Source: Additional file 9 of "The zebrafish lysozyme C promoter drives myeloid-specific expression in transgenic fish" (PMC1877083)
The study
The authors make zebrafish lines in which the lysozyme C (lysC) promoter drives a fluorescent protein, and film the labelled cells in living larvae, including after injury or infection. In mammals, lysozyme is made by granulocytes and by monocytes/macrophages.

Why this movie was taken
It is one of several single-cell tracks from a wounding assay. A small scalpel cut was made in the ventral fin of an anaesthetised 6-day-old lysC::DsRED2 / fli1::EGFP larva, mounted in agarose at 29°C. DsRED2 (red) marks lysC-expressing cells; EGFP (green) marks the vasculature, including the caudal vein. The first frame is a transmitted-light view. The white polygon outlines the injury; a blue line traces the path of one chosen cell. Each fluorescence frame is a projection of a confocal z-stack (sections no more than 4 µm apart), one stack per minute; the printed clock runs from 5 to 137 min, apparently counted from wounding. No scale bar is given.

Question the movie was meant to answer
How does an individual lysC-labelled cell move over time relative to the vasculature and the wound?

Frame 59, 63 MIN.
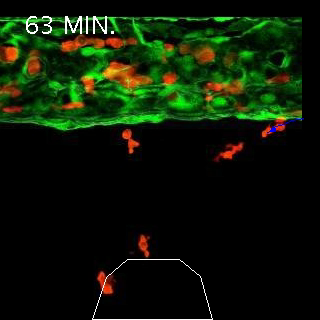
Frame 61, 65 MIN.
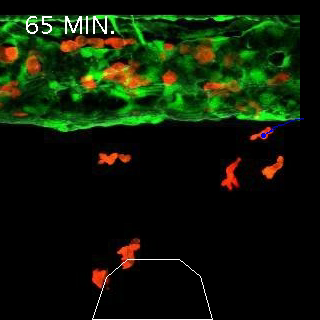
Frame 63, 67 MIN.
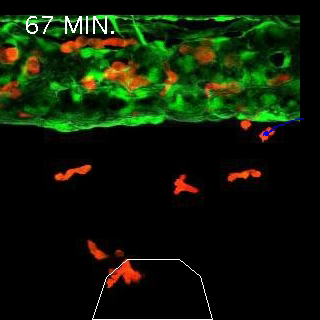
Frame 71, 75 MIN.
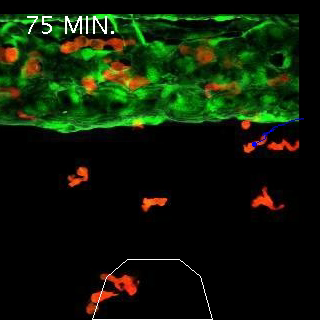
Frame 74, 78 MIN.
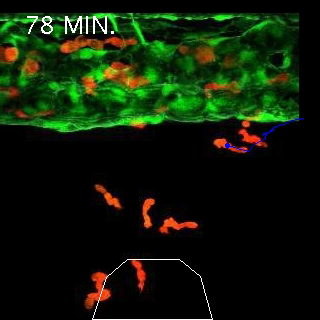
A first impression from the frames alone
The tracked recruit turns back about a third of the way to the wound and largely retraces its route. Seen: the tracked lysC-expressing cell leaves the border at 55-57 min and runs along the body. It stretches outward by 87, reverses by 93, and is withdrawn into the border near its start at 118-119. The outbound and return parts of the drawn track lie close together, and the cell never reaches the injury. Known: reverse migration is usually described for cells that have already visited a wound. Inference: reversal does not require contact with damaged tissue, so lost sensitivity, a body-side cue, or a physical track used in both directions are all possible.

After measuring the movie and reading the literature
Recruited immune cell turns back before the wound
In one filmed larva, one tracked immune cell moved partway toward a fin wound, stopped, turned and went back to near where it first appeared; the original authors already reported this, and its return path follows its outward path no more closely than random wandering would give.

What cannot be tested comes first: there is one recording of one larva, no unwounded control and no chemical reporter, so the cause of the turn stays open.

After a small cut in the ventral fin of a zebrafish larva, lysC-labelled leukocytes leave the tail's vascular region and cross the fin to the wound. One of the three cells the authors tracked in this recording does not get there. It appears at the right image edge at clock 55, moves out in bursts separated by halts, is farthest out at clock 87, waits four minutes, and comes back in bursts with a 15-minute stop on the way. The track ends at clock 122, 7 px from where it began. At its farthest its marker is 38% of the way from border to wound and its front about halfway. The turn-back is real.

The retraced route is not special. The return lies on average 3.9 px from the outbound path, but 17-22% of matched random walks do as well, and on the parts of the track where identity is securer the overlap is looser still (8 to 22 px, p 0.33-0.44). Identity is unsure at the start: in frames 55-60 the cell is merged with the one tracked in Additional file 7, which reaches the wound, and the colour ratio changes across this period. The turn and return, from frame 74, look like one cell. The end is also less clear than 'withdrawn into the border': the cell slides out of view along the underside of the border at the image edge.

One result leans against pure wandering. Only 9-13% of equally deep random walks, or 2.7% when started at frame 74, end as near the final position. I therefore keep weakly biased wandering at about 45% and a body-side cue or lost wound sensitivity at about 35%. The latter kind of mechanism is proposed in a review and was not tested here. Because the cell enters from outside the field, an earlier wound visit cannot be excluded.

Additional files 7 and 8 are the same recording, so they are not repeats. One undrawn cell hovers near the border and is lost there without nearing the wound.

The paper already reports this. It defines a third class of cells that move toward the wound, stop and return, names this movie as the example and draws the track in Figure 6C; Figure 5C shows the same assay without tracks. Only the measurements here are added. Related work on wound-experienced neutrophils finds departure close to random and receptor-dependent two-way motion. I score it as in the source paper and of low interest.

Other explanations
1. Body-side cue or loss of wound sensitivity (about 35%). For: burst-like return to the same border region; random walks rarely end there; a review proposes competing wound and vessel gradients and desensitisation. Against: other cells go to the wound at the same time; return straightness is not significant; no cue imaged.
2. Shared physical track used both ways (about 4%). For: low mean separation over the whole track. Against: p=0.17-0.22 for the whole track and 0.33-0.44 on the securer parts; last return leg up to about 12 px off; the other two tracked cells return by different routes.
3. Switch between cells (about 30% that the outbound part before frame 61 belongs partly to another cell; about 5% for the turn and return). For: merging and hue step at frames 55-61. Against: continuous shape and hue after 74.
4. The cell had already visited the wound before it entered view (about 10%). It first appears at the image edge at 55 min, so its history is unknown; the cell of Additional file 8 makes two outings.
5. Contact with a passing cell at frames 72-73 stopped it (about 5%). It slows after 74, but advances again in 81-83 and turns back only after 87.
6. Stage drift: rejected.

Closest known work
Nearest: PMC1877083 (source, opened): same cell and event, described and drawn; what is left as new is only the measurement. PMC3401556 (review, passages read): repeated traffic between wound and vasculature, competing gradients and desensitisation; concerns cells that had reached a wound, and cites the source paper among reports of reverse migration. PMC3413999 (passages read): departure of photoconverted wound neutrophils fits diffusion better than repulsion; same kind of explanation, but wound-experienced cells, tail transection, hours later. PMC6856356 (passages read): ventral fin wounds, forward and reverse tracks defined by contact with the occupied wound area, Cxcr1/Cxcr2 control; no turn-back before arrival in the passages read. PMC9686117 (passages read): review crediting reverse migration to Mathias 2006, a paper I could not find in the open set and know only through reviews. PMC7604347 (passages read): reverse migration and abluminal crawling, different injury.

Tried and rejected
Automatic dot tracking failed after frame 92 and was replaced by readings from crops. The overlap value for Additional file 7 was first undefined because of missing frames; redone in a check. A check (first rerun of the random walk) returned nothing and was replaced by a check. Drift rejected. Independent repeat rejected because the three movies share one recording. 'Retraced route' as a special property rejected by the matched random walk in checks. Against my wandering account: random walks end near the final position in only 2.7-13% of equally deep cases. The null uses one cell's own steps and is a weak test.

